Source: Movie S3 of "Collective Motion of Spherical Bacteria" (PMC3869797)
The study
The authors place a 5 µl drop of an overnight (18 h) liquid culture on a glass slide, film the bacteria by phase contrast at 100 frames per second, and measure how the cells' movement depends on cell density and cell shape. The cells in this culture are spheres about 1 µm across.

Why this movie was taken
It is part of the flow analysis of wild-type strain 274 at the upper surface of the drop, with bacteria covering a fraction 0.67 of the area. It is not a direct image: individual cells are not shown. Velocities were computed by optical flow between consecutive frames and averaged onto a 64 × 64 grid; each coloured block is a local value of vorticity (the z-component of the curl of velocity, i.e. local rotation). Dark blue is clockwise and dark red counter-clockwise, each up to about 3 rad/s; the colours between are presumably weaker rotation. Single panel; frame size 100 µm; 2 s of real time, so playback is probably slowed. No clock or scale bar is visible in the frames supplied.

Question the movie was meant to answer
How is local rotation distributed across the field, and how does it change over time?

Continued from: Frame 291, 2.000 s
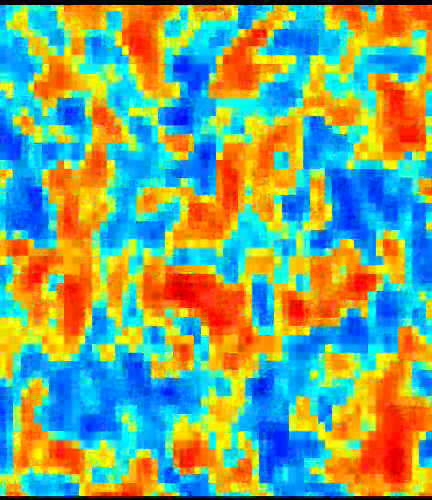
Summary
Flagellated *Serratia* crowd the drop's upper surface, where each swimmer stirs the fluid and bumps its neighbours. At this scale flow stops almost at once when pushing stops, so every rotating patch must be continually driven. Groups of cells probably push compatibly for a while, then fall out of agreement as they collide and turn.

The population was already swirling at 0.000 s. Broad regions kept their sign over the next 0.1–0.3 s while patches a few cells wide vanished or reversed. A strong counter-clockwise whirl gathered at lower right by 0.524 s, drifted about 15 µm toward the centre, and slowed and fragmented by 1.131 s. A second formed at far left by about 0.92 s and lasted to about 1.24 s. Opposed domains grew on the two flanks of one stream at upper right around 1.034 s; the clockwise one lost its middle by 1.428 s, and its counter-clockwise neighbour faded by 1.593 s. Counter-clockwise rotation gathered near lower centre by 1.324 s and closed into a whirl within a chain about 60 µm long by 1.593 s. At 2.000 s that whirl remained as a central bar beside a widened clockwise region. Links broke and re-formed throughout.

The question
The movie answers this well. Clockwise and counter-clockwise patches interlock across the field at all times, counter-clockwise holding 49–57% of the area, commonly 5–20 µm across, and no vortex dominates. On the map, rotation stays correlated over about 4–5 µm (fall to 1/e) and is uncorrelated by about 15 µm. Block by block the pattern's memory falls to 1/e in about 0.2 s, and in about 0.4 s when smoothed over roughly 5 µm, while some whirls last 0.5 s or more. The centre shows a full reversal, from mainly clockwise near 0.5 s to almost wholly counter-clockwise near 1.3 s.

The movie alone does not separate shear from closed whirls; the paper's velocity film, which matches this field at the same times, helps. It does not show the effect of density or cell shape. Periodic smoothing of the map makes a few fast changes uncertain. The two films' scales also disagree: cells above 40 µm/s circling 9 µm from a whirl's centre imply more than the stated 3 rad/s.

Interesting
1. *Coordination among spheres.* Same-sign motion often spans 5–20 cell diameters, although spheres lack side-by-side rod alignment. Shared flow is a good candidate: in dense *E. coli*, hydrodynamic interactions appear to be the main driver of collective motion and steric contact secondary (PMC6877613). The patches are clear, the mechanism here is a guess, and grid averaging contributes some smoothing. Test: add non-motile cells or tracer beads, vary density, and compare spherical with elongated cells.

2. *Fewer whirls than patches.* About 17% of strong cores lie within 8 µm of a closed whirl centre, against 6% by chance; the rest sit elsewhere, many probably beside bending streams. At 1.034 s the upper-right pair were the two flanks of one stream, whose speed peaked at their border. The strip at 0.524 s was the outer flank of a stream rounding a whirl. Well supported for these cases, a guess for the others. Test: separate strain from rotation in the original velocities.

3. *Turnover before a full turn.* Cores usually outlasted links. The longest-lived lower-right whirl was closed for about 0.65 s, while circling at 40 µm/s and 9 µm takes about 1.4 s, so cells probably completed about half a turn, or more if they swam faster. Cell reorientation may limit whirl lifetime. Transience is well supported, its cause is not. Test: track cells alongside the flow, and compare wild type with a smooth-swimming chemotaxis mutant.

